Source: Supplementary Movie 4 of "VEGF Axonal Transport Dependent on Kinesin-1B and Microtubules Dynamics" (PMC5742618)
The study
The authors express fluorescent VEGF in primary hippocampal neurons from embryonic Sprague-Dawley rats, film it in living axons by confocal microscopy, and test what microtubules and the motor protein kinesin-1B (KIF5B) have to do with its behaviour.

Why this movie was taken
It is one of the two-colour recordings of VEGF and the motor together. Neurons were co-transfected with human VEGF165-eGFP (green) and mouse kinesin-1B-DsRed (red); no drug or shRNA is described for this recording. The caption says 7-day-old axon; the methods say transfection at 7 days and imaging 24 h later. Three panels, stacked, show the same axon: merge (top), VEGF-eGFP (middle), kinesin-1B-DsRed (bottom). Cell body is toward the left, terminus toward the right. One frame every 1.98 s, clock 0 to 196 s; scale bar 5 µm. The heading in the frames is the authors' own label.

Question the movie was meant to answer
How do VEGF-eGFP and kinesin-1B-DsRed signals behave over time in the axon, and what is the relation between the two, if any?

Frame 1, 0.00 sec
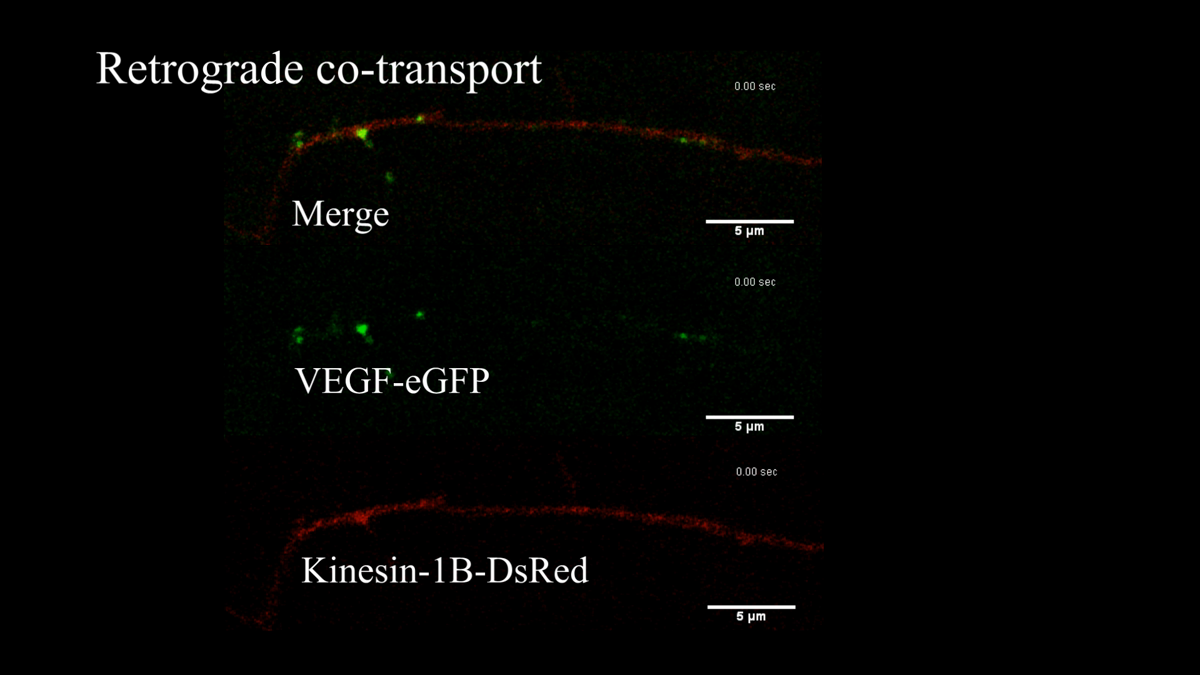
This axon carries VEGF, a secreted growth factor made in the cell body, folded through the ER and Golgi and packed into vesicles. In axons generally, microtubules point their plus ends toward the terminus, so kinesin-1 motors such as KIF5B haul cargo outward while dynein brings it back. Many vesicles carry both motors at once, so kinesin can ride home as an inactive or opposed passenger. The recording tests whether VEGF and kinesin-1B travel together; the authors' heading claims retrograde co-transport, which a single frame cannot show.

At the start, VEGF-eGFP is concentrated in a few discrete puncta, as expected of membrane-bound cargo: a pair at the proximal bend, a bright one with a dimmer neighbour beyond it, a single one further along, and a faint pair in the distal axon. The brightest may be a cluster of vesicles or a larger organelle. One punctum lies off the labelled axon, perhaps in an unlabelled process or outside the cell.

Kinesin-1B-DsRed instead fills the shaft almost continuously, probably because much of the overexpressed motor is soluble and not bound to cargo. It is slightly enriched beside the brightest VEGF punctum, but swelling of the axon there could explain that. Overlap alone therefore says little; shared movement would be stronger evidence.

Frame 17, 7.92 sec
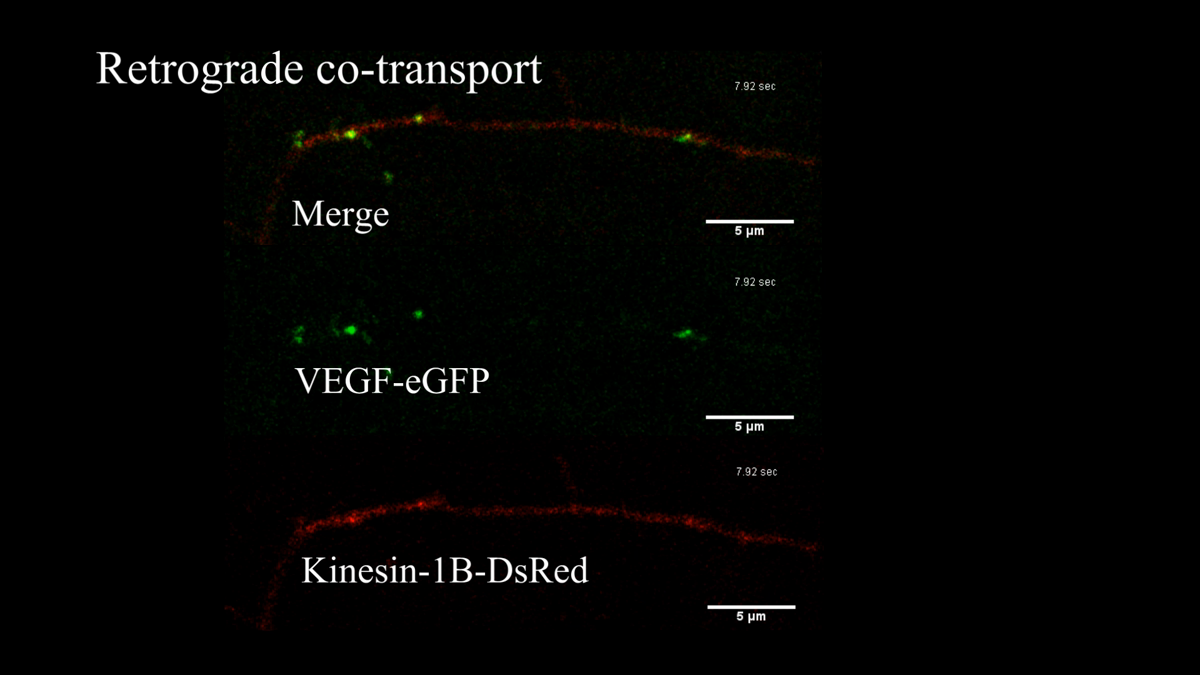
The brightest VEGF carrier has begun moving toward the cell body, creeping about 0.7 µm in 8 s (just under 0.1 µm/s) while its dim neighbour and the proximal pair stay put. That is slow for dynein, which in axons often exceeds 0.5 µm/s, so the carrier is probably large, tethered or pulled by opposing motors.

The small kinesin-1B enrichment shifts with it, which weakens my earlier suggestion of a fixed swelling. This fits motor riding on the carrier, probably inactive or outcompeted. A bulge moving with a large organelle could look similar. Some eGFP bleed-through is possible too, but the VEGF puncta lying off the shaft carry only about half as much DsRed for their brightness. Such a short step is only a first hint of co-transport.

In the distal axon, a further VEGF carrier comes in from the terminus side, advances about 1 µm, mostly in the last 2 s, and merges with the faint parked pair into a brighter, elongated patch. Kinesin-1B rises locally with it, so a second cargo may also carry motor, although the uneven soluble pool makes this weak on its own.

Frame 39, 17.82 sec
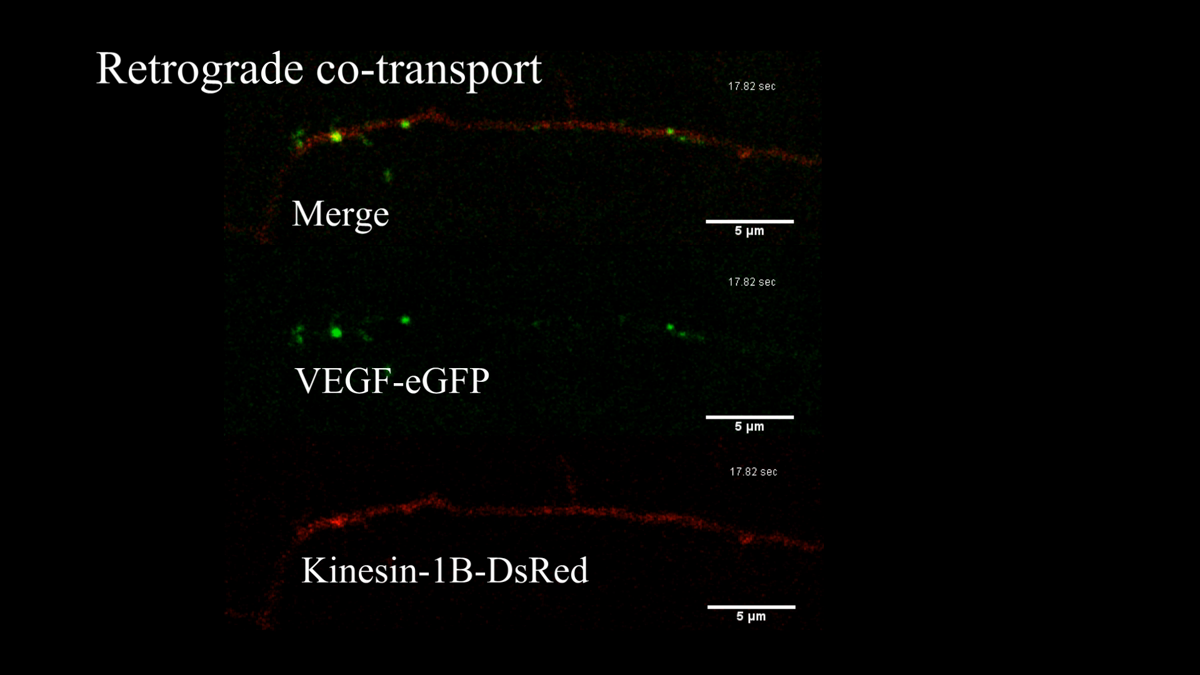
Three VEGF carriers now move toward the cell body, so retrograde traffic is not peculiar to the brightest one. That carrier goes about 0.8 µm further, still near 0.08 µm/s, while its dim neighbour and the proximal pair stay in place. The next carrier out is still until about 16 s, then steps back roughly 0.7 µm within one 2 s interval (at least 0.35 µm/s). This stop-and-go is typical of dynein-driven cargo escaping a tether or opposing motors, though neither is visible. In the distal axon, the incoming carrier advances about 1 µm and passes the fainter parked puncta, so the elongated patch held several separate cargoes.

Kinesin-1B shows local enrichment on all three. It again follows the brightest carrier, and a smaller rise travels inward with the distal one while the shaft around it does not change. Beside the stepping carrier, a DsRed spot that marked its parking place drops by about a third when it leaves, although the thickening at the nearby kink stays behind. This favours bound motor on several cargoes over a fixed swelling. A kinesin-rich spot near the terminus remains without obvious VEGF, so motor also gathers where no cargo is seen.

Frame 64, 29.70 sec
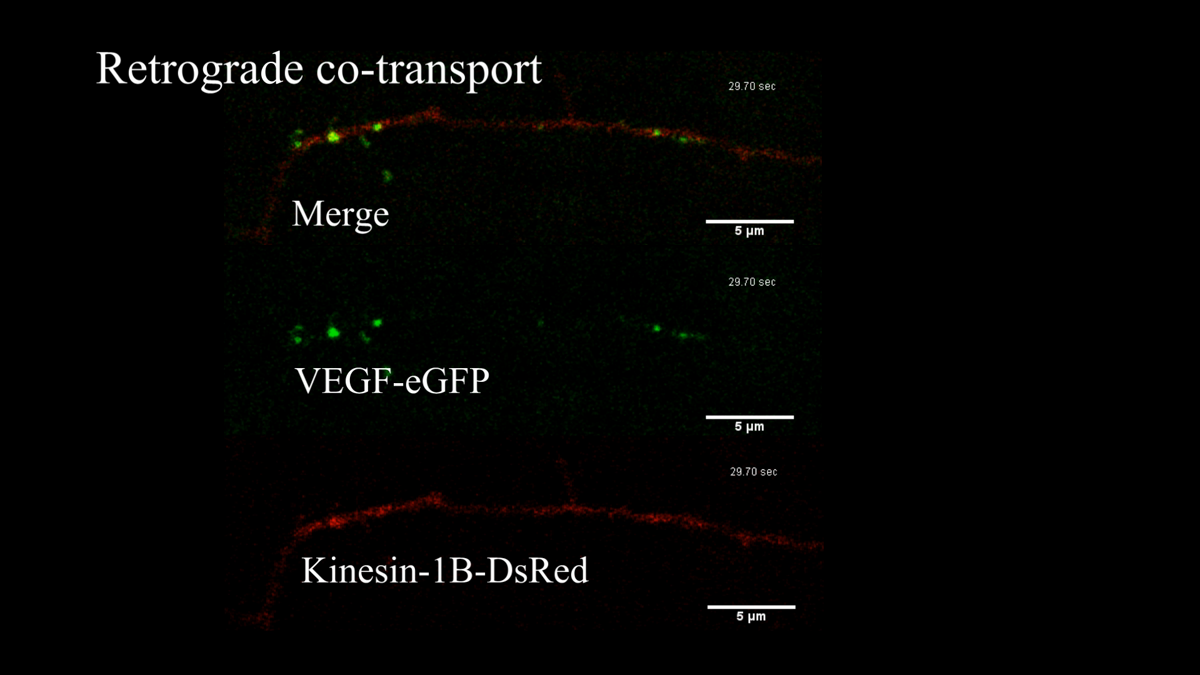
The second VEGF carrier completes a retrograde run and then stalls. It covers about 1 µm in the first 2 s (roughly 0.5 µm/s, within dynein's usual axonal range), slows over the next 4 s, and stays put from about 24 s, beside the brightest carrier's stationary dim neighbour. The distal carrier also moves about 0.8 µm inward, mostly before 24 s, leaving the parked puncta behind, so these vesicles move independently. The brightest carrier has almost stopped, shifting no more than 0.2 µm. These pauses probably reflect dynein detaching, a tether or opposing kinesin; crowding near the parked vesicles is also possible.

Kinesin-1B still marks the brightest carrier, but a paused carrier adds no new evidence of co-movement. At the second carrier's stopping place a DsRed rise appears as the carrier arrives and persists, flickering, through the pause. Because that place was not enriched before, motor most likely arrived with the cargo. Its strength relative to VEGF is only slightly above that of the off-shaft puncta, so some eGFP bleed-through could contribute. The distal carrier also keeps its own DsRed rise as it slows and stops.

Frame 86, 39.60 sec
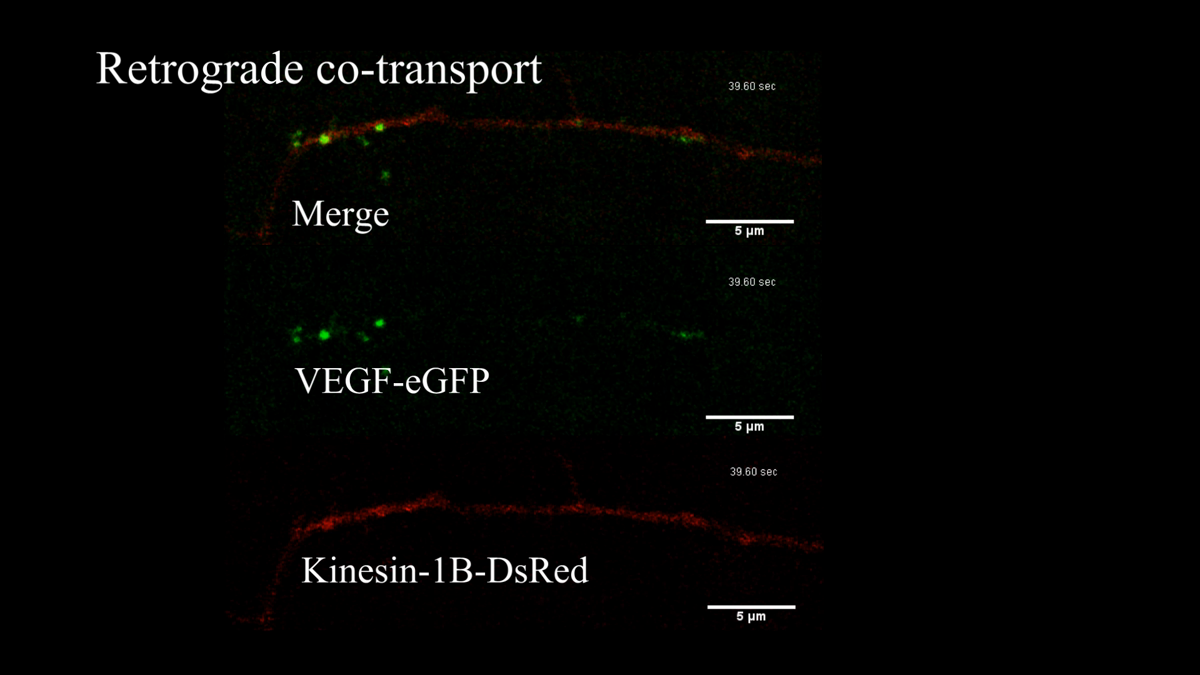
The distal VEGF carrier makes the longest retrograde run so far, about 4.4 µm in 10 s. It starts at roughly 0.2–0.3 µm/s, then speeds up to about 0.5 and finally 0.9 µm/s, reaching the base of the thin side branch while the parked puncta it left stay put. Dynein along a continuous microtubule track would explain the late speed, probably with more motors engaged or less resistance. The carrier dims as it goes, probably through motion blur or a change of focus rather than VEGF release.

Kinesin-1B shows a weak local rise that keeps pace with this run until about 38 s, then merges with the DsRed-rich branch base. The fastest transport here therefore also looks accompanied by motor, probably as an inactive or overpowered passenger, although single frames are noisy and some eGFP bleed-through could add to the signal.

The brightest carrier resumes its inward creep, about 0.5 µm with nearly half in the last 2 s, and its kinesin enrichment stays close to it. The second carrier remains stalled and its DsRed spot becomes clearer, so each carrier is still regulated separately.

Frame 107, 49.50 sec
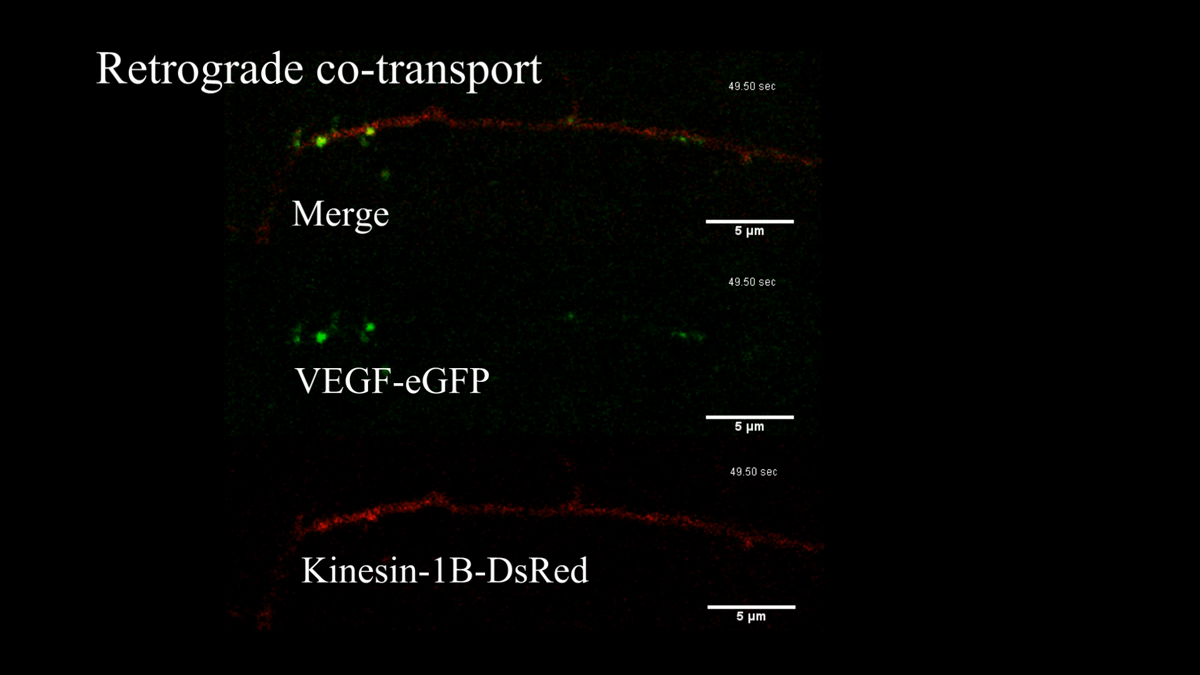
The second VEGF carrier has escaped its long stall and crept back toward the cell body, while the fast distal carrier's run has ended. The second carrier stays parked until about 43 s, moves roughly 0.5 µm over the next 4 s (a little over 0.1 µm/s), then pauses just beside the stationary dim neighbour. This is several times slower than its earlier run, probably because dynein is still working against a tether or opposing kinesin.

Kinesin-1B shifts inward with this step and forms a distinct spot at the carrier's new position around 47–50 s. VEGF-eGFP did not brighten to match, which makes bleed-through less likely and strengthens the case that a second carrier also bears motor.

The distal carrier slows sharply, covering only about 0.4 µm, mostly by 44 s, then lingers near the kinesin-rich branch base, where its own share of DsRed is hard to separate. Microtubule ends or crossings there could stall it. The brightest carrier barely moves.

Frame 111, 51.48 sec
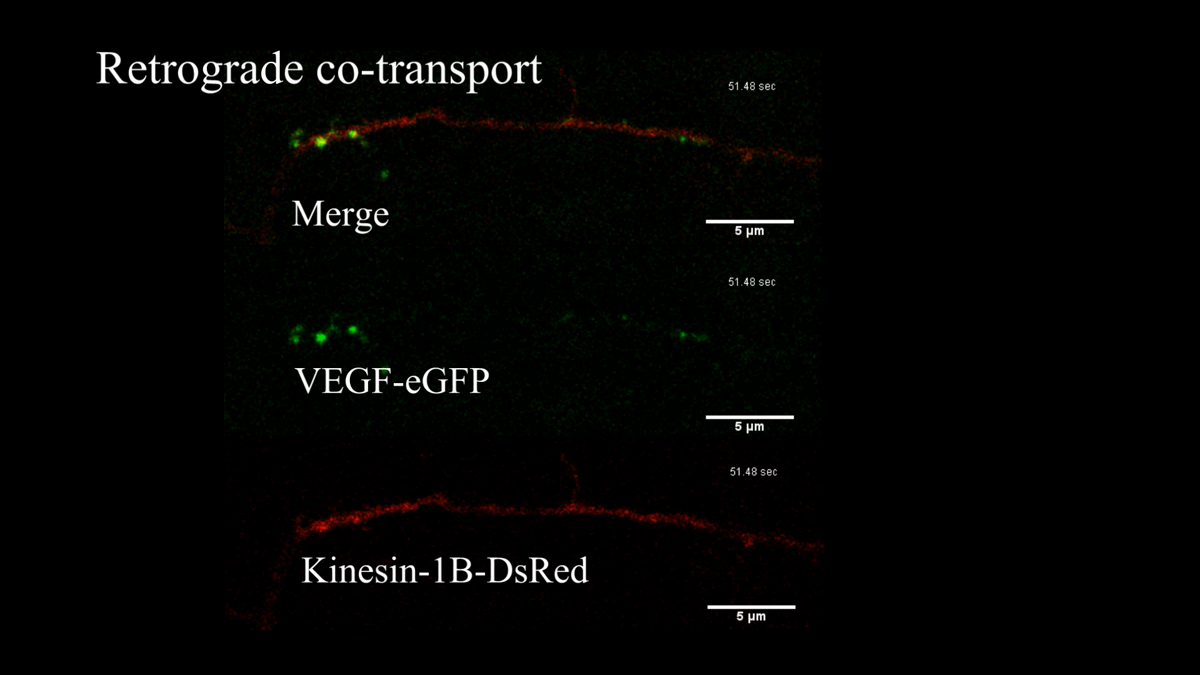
The second VEGF carrier breaks out of its pause and passes its stationary dim neighbour, covering about 1 µm toward the cell body in this single 2 s interval. That is roughly 0.5 µm/s, matching its earlier fast run and several times its recent creep. Dynein on this carrier was therefore probably restrained rather than intrinsically weak, and a tether or opposing kinesin may have let go. Because the neighbour stays behind, the two were not firmly linked.

Kinesin-1B loses its distinct spot where the carrier had paused, and a weaker rise appears at the carrier's new position. This matched shift favours motor riding along as an inactive or overpowered passenger. The new rise is smaller than before and sits on an uneven soluble pool, so one step alone remains modest support.

The brightest carrier holds still with its kinesin enrichment. At the branch base, the distal carrier fades and elongates toward the cell body, which may be the start of a new departure. Farther out, a faint VEGF punctum seen since the start remains parked.

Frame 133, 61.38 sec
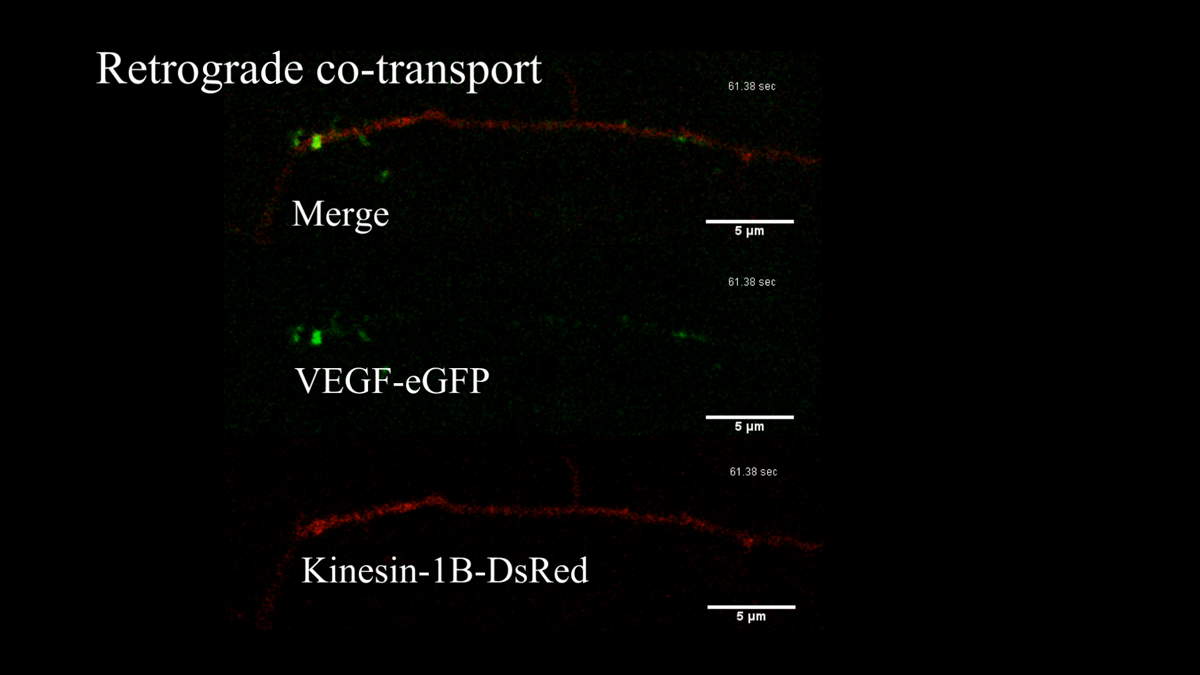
The second VEGF carrier catches up with the brightest one, and the two now sit side by side across the axon. It covers about 2 µm toward the cell body, at roughly 0.25–0.3 µm/s until 55 s, then slows as the pair makes contact. The brightest carrier shifts only 0.2–0.3 µm inward, mostly after contact, so the faster dynein-driven cargo probably ran into a slow or tethered one. The joint outline remains two-lobed and turns from end-to-end to side-by-side, which suggests close packing or docking on neighbouring microtubules; fusion is possible but not shown.

Kinesin-1B keeps a local rise with the second carrier until it meets the brightest one, then is enriched beside the joined pair. This agrees with motor on both, although after contact the shares can no longer be separated.

Farther out, the distal carrier leaves the branch base toward the cell body as a faint punctum, about 1.3 µm, mostly by 55 s. Its stall there was therefore temporary. The parked distal group stays put.

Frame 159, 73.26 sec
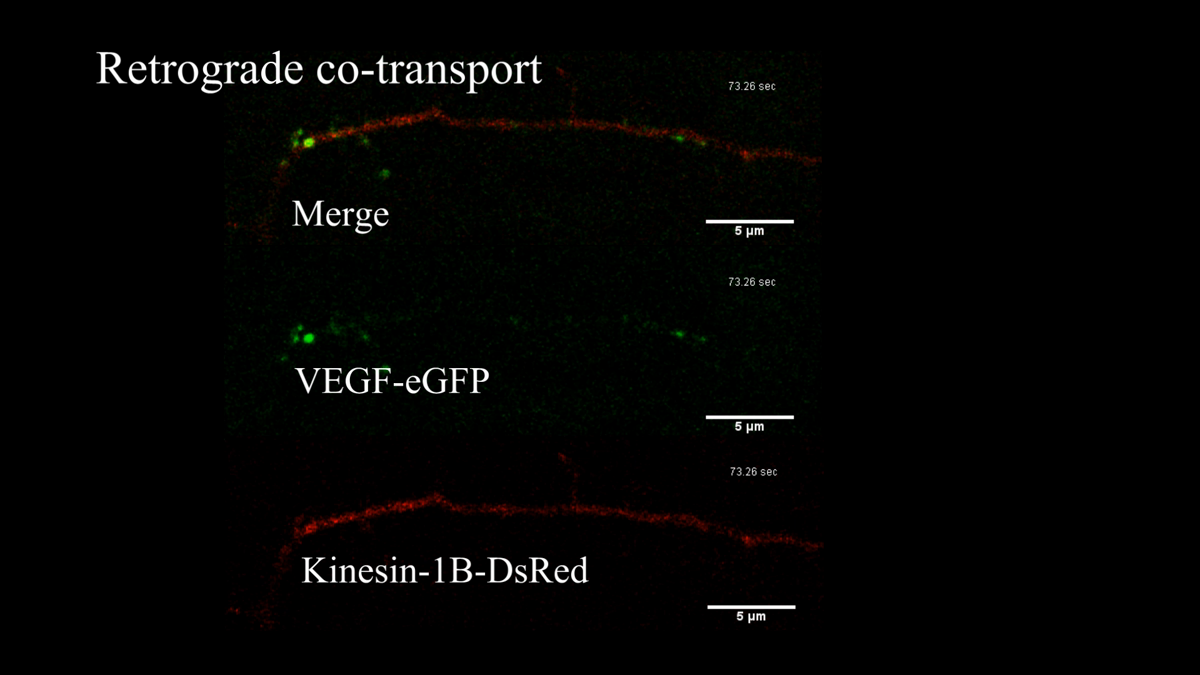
The two VEGF carriers that met at about 61 s separate again, so their contact was temporary and fusion is now unlikely. They stay side by side until 63 s. The dimmer one, most likely the second carrier, then slips ahead toward the cell body, covering about 0.7 µm in 2 s. It is clearly separate by 67 s and passes the parked proximal pair. By 73 s a faint VEGF punctum lies just around the bend, probably the same carrier leaving focus. Dynein could have resumed pulling on another microtubule track, letting the carrier get past its slow neighbour.

The brightest carrier lags, moving only about 0.4–0.5 µm inward, mostly in the last 2 s. Its restraint was therefore its own and not caused by the collision.

Kinesin-1B stays enriched beside this brightest carrier as it steps, which again favours co-movement there. Only a weak DsRed trace rounds the bend with the faster carrier, so motor on it is likely but less certain.

The former distal carrier creeps on through the mid-axon, nearly 2 µm at about 0.15 µm/s, too faint to judge its motor. The distal VEGF pair stays put.

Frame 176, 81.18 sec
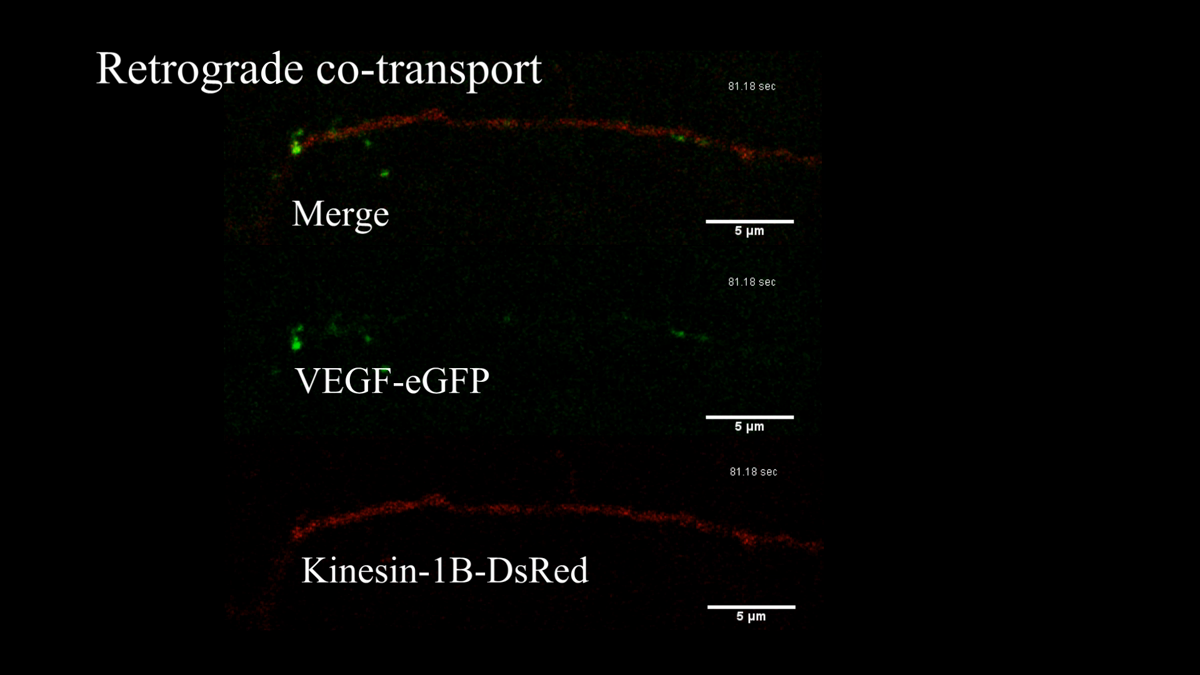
The brightest VEGF carrier makes its largest retrograde advance for some time, about 0.8–0.9 µm, bringing it to the axon's bend beside the parked proximal pair. Roughly half comes in the first 2 s (about 0.2 µm/s), then it slows to 0.1 µm/s or less after 77 s. Dynein can therefore still pull this carrier faster than its usual creep, and resistance probably returns at the bend, where curved microtubules or the parked vesicles may hinder it.

Kinesin-1B remains concentrated at this carrier as it reaches the bend, with the DsRed spot matching the VEGF position at 81 s. This extends the evidence for co-movement, because the spot clearly moved up to the bend with the cargo.

The faint VEGF punctum past the bend drifts about 0.8 µm farther inward while fading, supporting its earlier reading as a departing carrier, and a weak DsRed trace drifts with it. In the mid-axon, the creeping faint carrier all but stops. The distal pair and the dim neighbour stay parked.

